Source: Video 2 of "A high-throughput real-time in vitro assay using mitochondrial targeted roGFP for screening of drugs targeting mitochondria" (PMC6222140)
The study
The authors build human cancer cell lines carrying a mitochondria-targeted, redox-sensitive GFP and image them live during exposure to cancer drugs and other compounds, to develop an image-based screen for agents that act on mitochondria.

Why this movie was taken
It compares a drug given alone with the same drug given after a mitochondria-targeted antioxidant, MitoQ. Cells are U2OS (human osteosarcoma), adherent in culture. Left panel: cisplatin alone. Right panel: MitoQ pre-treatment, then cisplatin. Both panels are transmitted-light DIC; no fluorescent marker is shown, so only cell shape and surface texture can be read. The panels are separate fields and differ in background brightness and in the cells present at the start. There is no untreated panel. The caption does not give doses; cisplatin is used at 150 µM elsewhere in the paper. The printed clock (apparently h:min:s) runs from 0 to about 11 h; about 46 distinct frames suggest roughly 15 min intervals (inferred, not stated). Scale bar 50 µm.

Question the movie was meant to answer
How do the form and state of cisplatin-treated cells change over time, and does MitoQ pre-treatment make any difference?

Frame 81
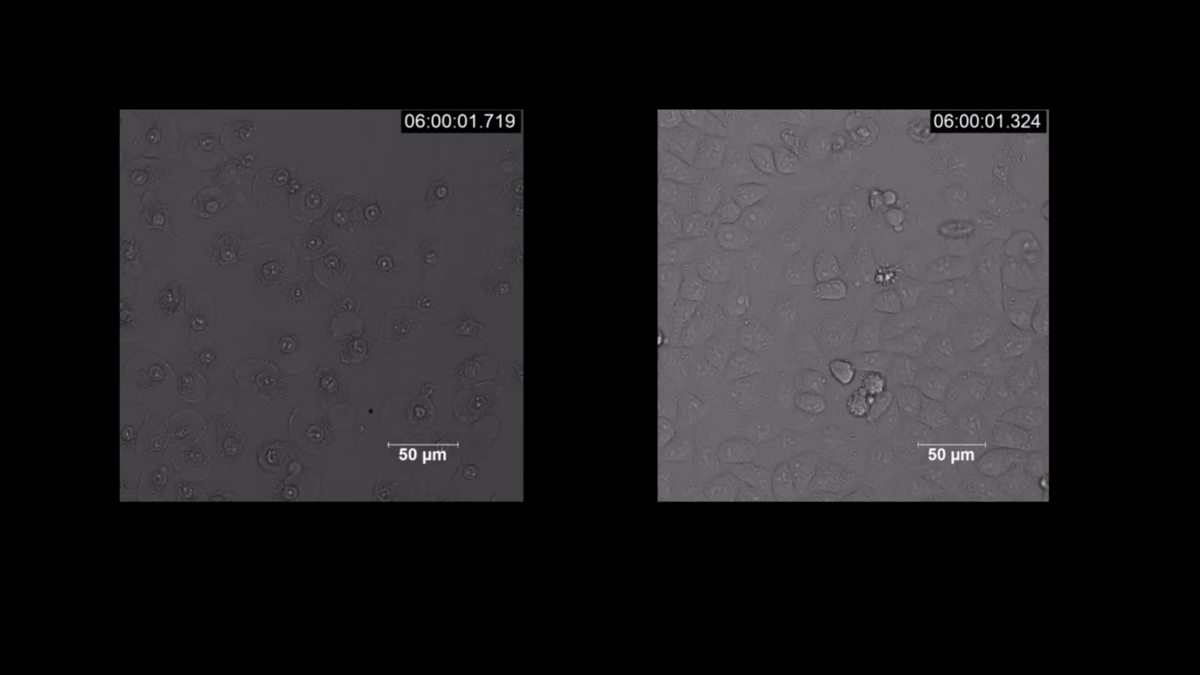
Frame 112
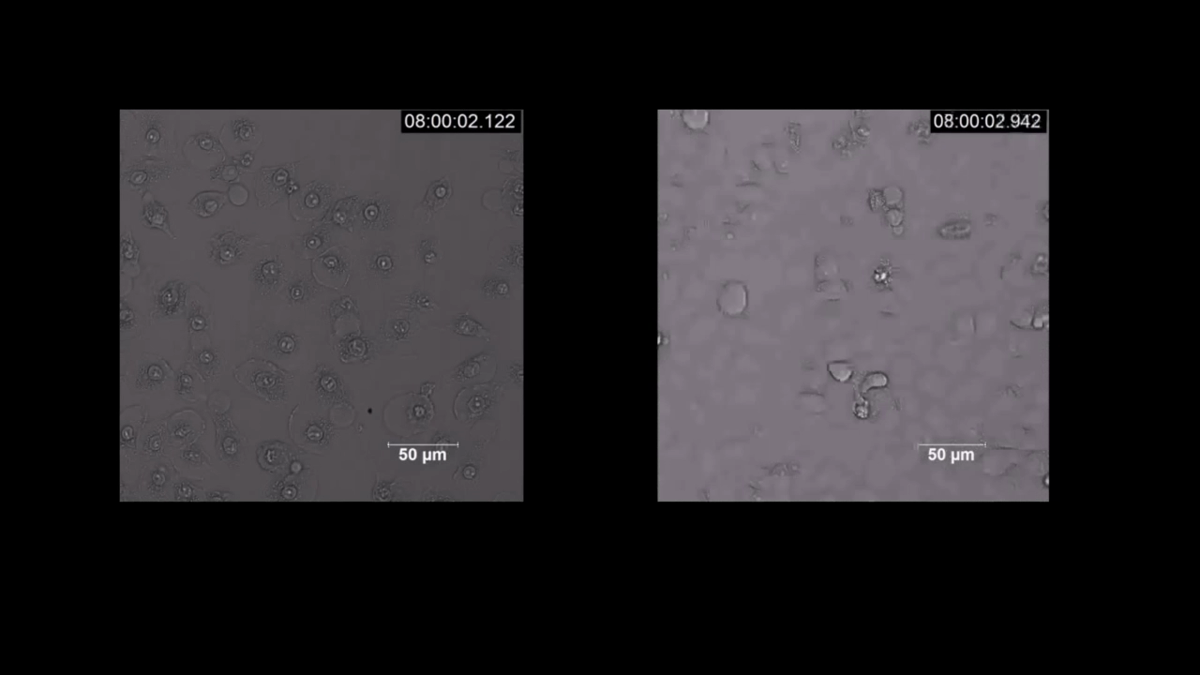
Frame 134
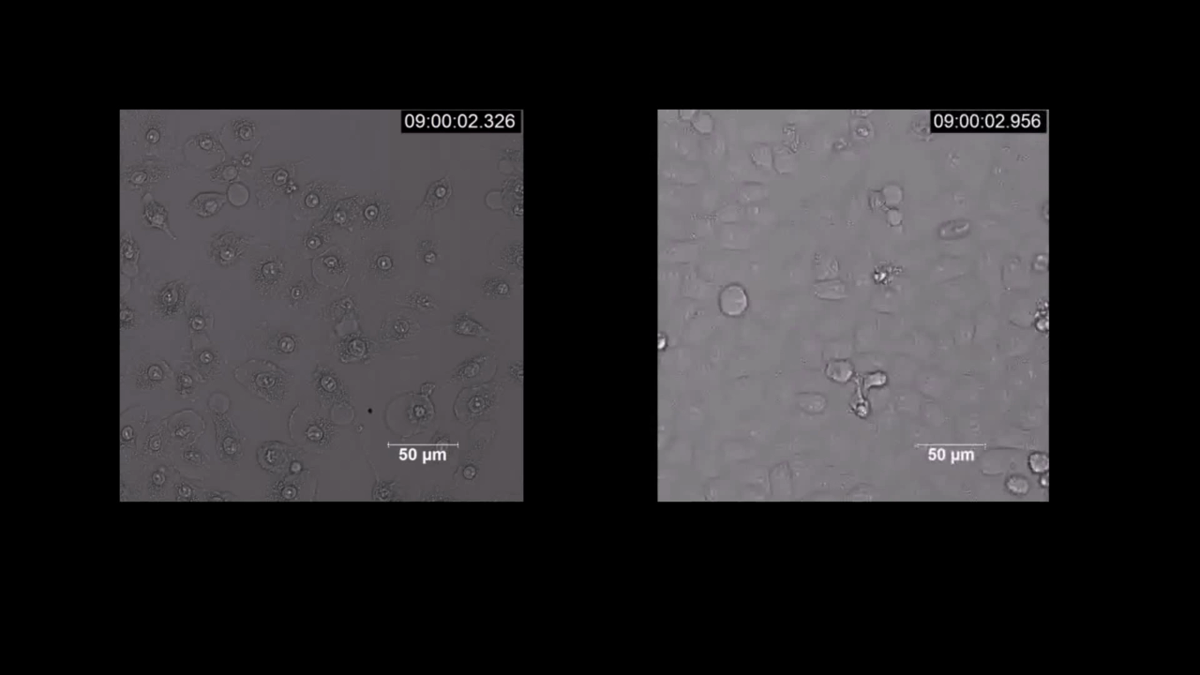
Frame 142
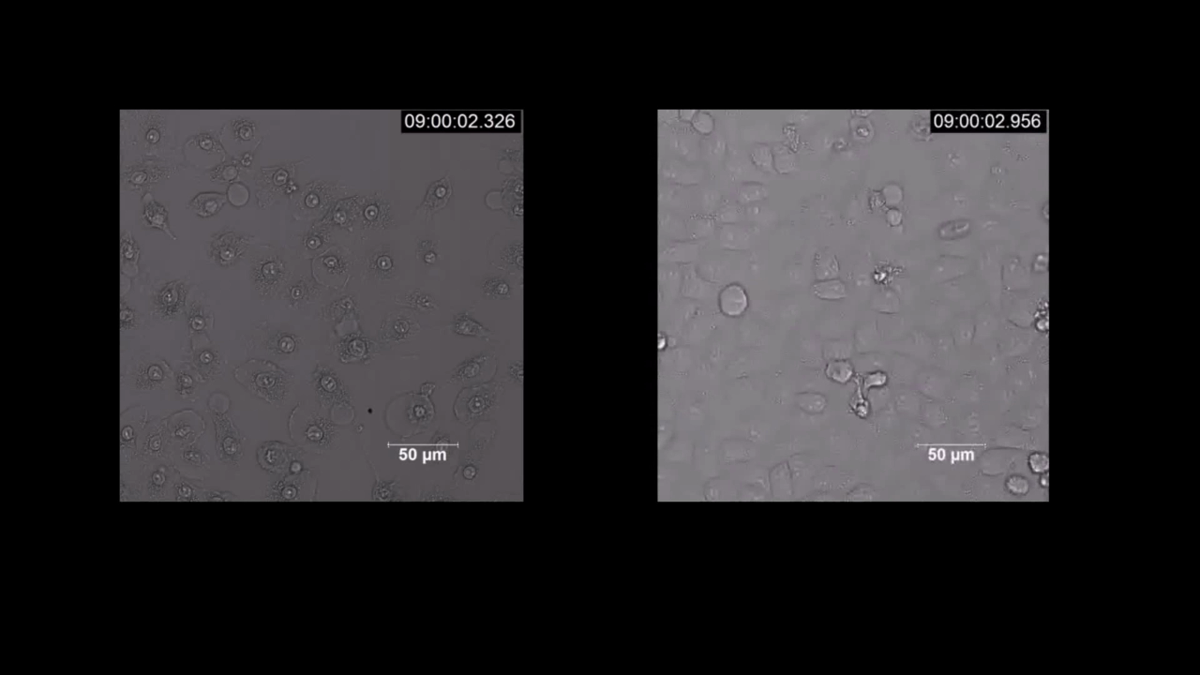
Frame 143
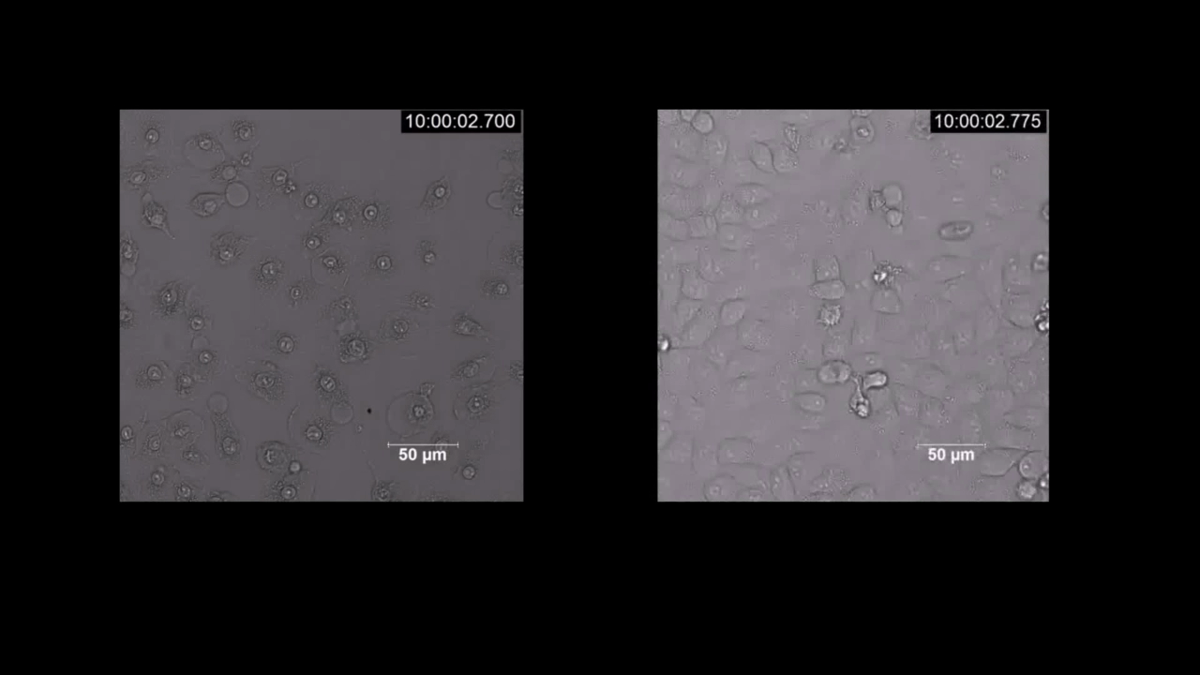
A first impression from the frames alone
Cells keep entering mitosis for hours in cisplatin after MitoQ. Seen: previously flat cells round up at about 5, 7 and 8 h, some with a midline, and several are replaced by spread daughters within 1–2 h. Established: a lipid-directed mitochondrial antioxidant should not remove nuclear crosslinks, and heavy crosslinking should hold cells in S or G2. Inference: MitoQ may do more than scavenge oxidants. It might lower cisplatin uptake or activity, or weaken checkpoint signalling; or these cells were already in late G2, or received little effective drug. If uptake falls, the apparent mitochondrial rescue would be misread.

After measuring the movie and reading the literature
Some MitoQ-pretreated cells still divide in cisplatin
In one field of roughly 95 cells given MitoQ and then cisplatin, five flat cells (plus two at the edge) clearly round up and divide 5 to 10 hours into the movie, but there is no usable cisplatin-only comparison, so the movie cannot say that MitoQ is the reason.

What cannot be tested comes first: no marker of cell-cycle stage, DNA damage or platinum is shown, and there is no untreated, MitoQ-only or sound cisplatin-only field. Why these cells divide is therefore open.

That they divide is seen. In one MitoQ-then-cisplatin field of about 95 cells, nine divisions begin after time zero: two at 1-2 h, none at 3-4 h, and seven at 5-8 h, two of these cut by the edge. The file holds only twelve images, one per hour. Cells A, B, D and E pass from flat to round or paired to two daughters; C has the clearest plate but an uncertain second daughter. E's plate shows at 9 h, not 8 h, where compression blurs it. Not every round cell is mitotic: G rounds at 5 h and never divides, and others bleb and die. Some daughters stay or become round by 11 h. A ring detector finds most of the round cells but misses pairs and has false hits.

The MitoQ inference is not established. The cisplatin-only field has about 50 cells, blistered in the first hours and nearly static later (texture correlation 0.81-0.92 against 0.42-0.74 on the right, from 4-5 h; before then the measure does not separate the fields clearly). No division after 0 h was seen there, but sick cells cannot report a checkpoint. The other cisplatin movie shows no division in about 20-25 cells; about two would be expected at the rate here, so it decides nothing.

The likeliest reading is ordinary: cells late in S or in G2 finish their cycle. In squamous carcinoma cells without MitoQ, those that slip into mitosis do so about 3.5 h after cisplatin (PMC5029634). Against it, most divisions here come later, after a lull, and the doses differ: 16 uM there, 150 uM listed here. The clock's relation to drug addition is not stated. Weaker effective drug in this dish remains possible, although about half of MitoQ-cisplatin cells are oxidised at 24 h (Fig 2F).

The source paper reports redox ratio and death, not division; Figs 1, 2 and 5 were viewed. Supplementary Fig 4 would not open. Searches found no test of MitoQ on cisplatin entry or DNA binding. What is left as new is the setting, in one field. Platinum-DNA adducts with a G2 marker, in matched healthy fields with and without MitoQ, would settle it.

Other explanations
1) Less effective cisplatin in this dish (dose, solvent, time of addition, or MitoQ lowering uptake/reactivity): about 20%. FOR: most neighbours stay spread; late entries at 5-8 h. DMSO is said to abolish platinum drugs' effects (PMC9814479, abstract only), but the solvent here is not given in the Methods part read. AGAINST: blebbing and dying cells; Fig 2F plots about 49% of MitoQ+cisplatin cells with high ratio at 24 h, versus about 87% for cisplatin alone and 10% for controls (read off bars). Test needed: platinum adducts; cannot be run.
2) MitoQ weakens the G2 checkpoint: about 7%. FOR: none direct. Test needed: pChk1, cyclin B; cannot be run.
3) MitoQ only keeps cells alive, so those able to divide do so: about 13%. FOR: the paper's claim of less death. AGAINST: the left field is abnormal by 0-2 h, earlier than strong oxidation in mmc1 at 8-9 h, so it is poor evidence of rescue.
4) Dying cells misread as mitoses: under 3% for A, B, D, E; true for G; C has a plate but an uncertain second daughter.
5) Left/right contrast (0 divisions seen after 0 h in about 50 left cells) is a field problem: likely. Left cells are blistered and nearly static: consecutive-hour texture correlation 0.81-0.92 from the 4-5 h pair on, versus 0.42-0.74 on the right over the same pairs. Contrary measurement: before that the left values (0.53-0.71) are not higher than the right's at 2-4 h (0.66, 0.71), so early stasis is judged by eye only; contrast and compression also change the numbers.

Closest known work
NEAREST, opened by passages: PMC5029634. Same: time-lapse of cancer cells in cisplatin, a subset enters mitosis after drug (about 3.5 h mean, inferred late S/G2) without mitotic delay; 11% of UM-SCC-38 but 1% of HaCaT continued cycling; 59% of cells exposed in mitosis divide and then die. Different: 16 uM, squamous cells, no MitoQ. Left as new here: only the setting (U2OS, MitoQ pretreatment, listed dose 150 uM), one field.
PMC6299096, opened by passages: HCT116 sisters born after 12.5 uM cisplatin are analysed; no MitoQ.
PMC9814479, not opened (abstract): DMSO abolishes platinum drugs' effects; bears on a rival.
PMC2747574, not opened (abstract): topotecan, cell-cycle origins of escape by time-lapse.
Searches pairing MitoQ with cisplatin, uptake or platination returned no paper whose shown abstract tests MitoQ on cisplatin entry, adducts or mitosis in cancer cells.

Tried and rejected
Left panel as a mitosis control: about 50 cells, blistered and later static. mmc1 as cisplatin-only control: too few cells, no DIC. mmc3 camptothecin as second genotoxin: widespread rounding hides mitosis. mmc6, mmc7 as low-toxicity baselines: too faint or flattened by compression. Automatic ring counting: misses ovals and pairs, has false hits. A real lull at 3-4 h: too few events. Supplementary Fig 4 picture: would not open; my first draft said it could not be viewed before I had tried.

